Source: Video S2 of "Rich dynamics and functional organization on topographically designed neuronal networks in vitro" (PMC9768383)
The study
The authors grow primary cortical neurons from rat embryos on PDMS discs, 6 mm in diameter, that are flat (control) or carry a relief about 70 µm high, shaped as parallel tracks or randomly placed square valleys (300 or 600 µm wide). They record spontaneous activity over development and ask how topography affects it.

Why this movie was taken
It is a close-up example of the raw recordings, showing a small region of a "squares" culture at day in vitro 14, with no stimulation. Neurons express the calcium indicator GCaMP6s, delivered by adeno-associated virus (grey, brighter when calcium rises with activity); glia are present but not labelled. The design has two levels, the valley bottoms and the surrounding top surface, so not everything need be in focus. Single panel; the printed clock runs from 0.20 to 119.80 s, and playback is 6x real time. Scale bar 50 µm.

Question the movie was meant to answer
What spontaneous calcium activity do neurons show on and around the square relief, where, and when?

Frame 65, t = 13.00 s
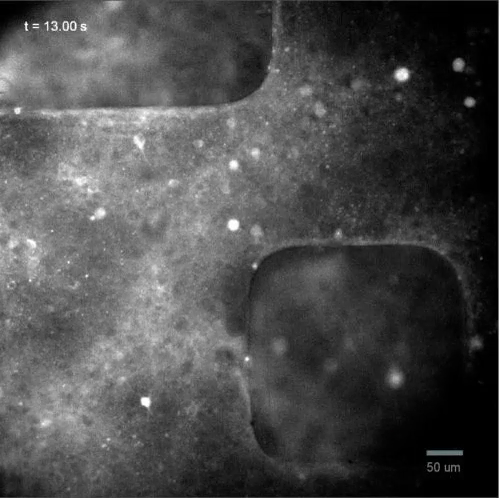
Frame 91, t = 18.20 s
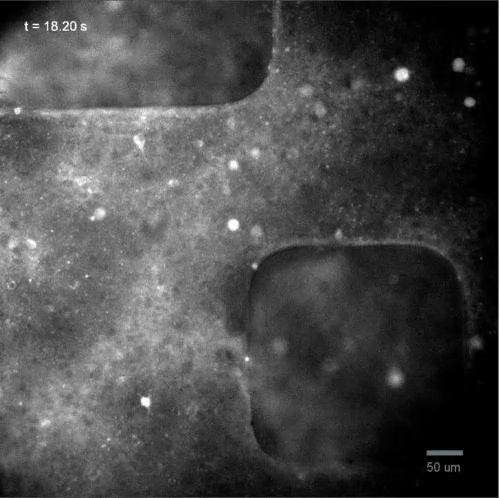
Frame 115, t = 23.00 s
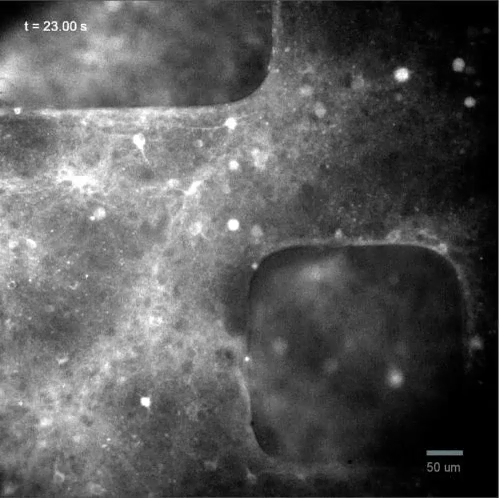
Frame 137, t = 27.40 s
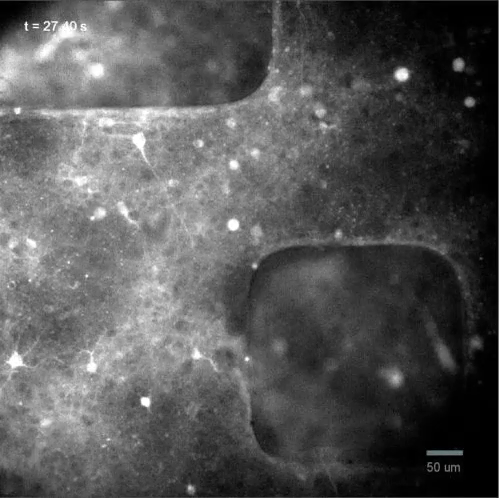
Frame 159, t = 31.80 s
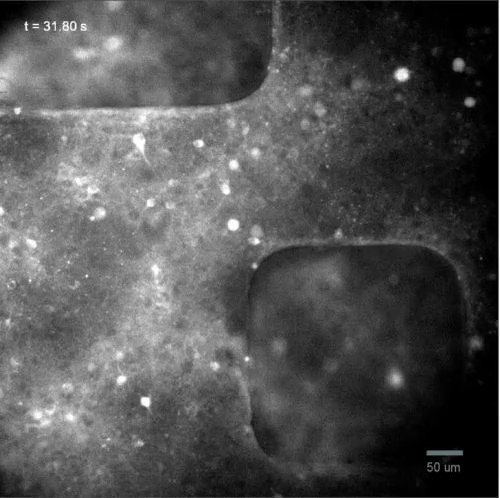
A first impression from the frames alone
Intermingled neuron sets that repeat for over 90 s and almost exclude each other, without following the relief. Bursts reuse a few sets with stable members: about 30 of 33 somata of the 59 s burst had fired at 13 s, and 186 of 217 in the 78 s burst had fired at 28 s. The first and second sets share only about 3 somata and are essentially absent from the large bursts, though their cells lie side by side and each set includes floor cells. In a dense recurrent culture, neighbours would be expected to join a burst that fills the neuropil around them. Separate synaptic communities, mutual inhibition or distinct cell types could explain it. Sub-population bursts are known in cortical cultures; the near exclusion across two levels is the part worth following.

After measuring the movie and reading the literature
Interleaved neuron groups fire in separate bursts
In one patch of one dish of rat cortical neurons, two small groups of cells that fired together early in a two-minute movie fired together again later, but only about 1 in 10 of them (7 of 69) registered in a later large burst that recruited 109 of 126 cells of a third group lying among them, no more than random nearby spots did.

Not tested here: cause. There is no flat control at cell scale, no drug and no wiring data, and the one other cell-scale movie, of tracks, shows the opposite: 55 of 61 and 53 of 59 small-burst sites join the large burst. What follows describes one field for two minutes.

Neurons in a dissociated cortical culture usually join one shared burst. Here the same few groups fire repeatedly: A at 7, 37 and 99 s, B at 13, 59 and 65 s, and a larger group C at 28, 45 and 78 s. Burst maps correlate at about 0.7-0.9 within a group and near zero between A or B and C.

C bursts flood the image and might hide A and B cells. I therefore picked cells only from bursts before 38 s and scored them in later bursts, two to three seconds after onset, when little is saturated. A cells score 25 of 27 in the next A burst, but 0 and 1 of 27 in the two later C bursts. B cells score 38 of 42 in a later B burst, but 6 of 42 in each C burst. C cells score 83 and 109 of 126 in C bursts, but 7-9 of 126 in A, B and the 106.6 s burst. Random nearby points score 6-17%. Adding each set's own signal to the C frames brings A to 23-24 of 27 and B to 32-33 of 42, so recruited cells would mostly have been seen.

Some evidence weakens this. B is less cleanly separated from C than A is. Of 177 A, B or 106.6 s sites, 26 also scored in the 28 or 78 s burst. Cells cluster somewhat by family, though the typical A or B cell lies about 30 um from a C cell.

The first reader's account needs two changes. A and B do not exclude each other: overlap is at chance and they fire together at 23 and 106.6 s. And the relief matters: the right valley holds 17-23 active blobs in C bursts against 0-4 in A or B bursts.

The best reading is two communities with weak effective excitation between them. Cross-inhibition is the main rival: silence cannot be told from suppression. GABA-A blockade would separate them.

The paper analyses square regions, does not resolve single cells, and says squares cultures of this age mostly burst as a whole (Figs 2 and 4). The nearest work opened, PMC4815764, already reports repeating, sometimes dispersed sub-populations in bursts. What remains new is separation among near neighbours at cell scale, not found in nine searches.

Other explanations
(1) Cross-inhibition between communities, about 0.2. For: inhibition was intact and A/B soma contrast dips in C bursts. Against: C cells dip likewise in A/B bursts, as expected for a silent soma in brightening neuropil. The movie cannot separate silence from suppression.
(2) Cell type or lineage, about 0.12. Soma size (15-16 um) and half-decay (1.0-1.4 s) do not differ, which is weak evidence. GCaMP is under synapsin, so all are probably neurons.
(3) Topography alone, top against bottom circuits, about 0.06: C dominates the floor, but 107 of 136 C cells are on the plateau.
(4) Refractoriness or slow state, about 0.04: does not explain fixed identity in held-out bursts.
(5) Saturation, neuropil or focus artefact, about 0.03: late windows and injection argue against.

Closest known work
Nearest: PMC4815764 (opened at passages). Dissociated rat cortex on a 4,096-electrode array; bursts repeat in distinct patterns built from sub-populations, some spatially dispersed. Same: repeating, dispersed sub-populations. Different: patterns share sub-populations in sequence. What is left as new: near-absence of one family from the other's bursts at single-cell scale among cells about 30 um apart, in one field.
PMC9768383 (source, opened): ROI-level burst groups and modules; no cell-level exclusion found.
PMC5549760 (opened at passages): burst classes start from functional communities that are spatially segregated, not interleaved.
Abstract only: PMC6554329 (burst initiation sites), PMC3704672 (leader neurons, bears on set L), PMC4175468 (two physically separated connected populations).

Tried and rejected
Duplicated frames: none. Saturation hiding cells: late windows and injection argue against. Circular choice of sites: held-out bursts give the same answer. A against B exclusion: rejected, overlap at chance and co-firing. 'Does not follow the relief': rejected as stated, floor is mostly C. L as part of C: not supported by membership. Size or decay difference: none. Repeat in tracks: no, nested. Nine literature searches, no match.

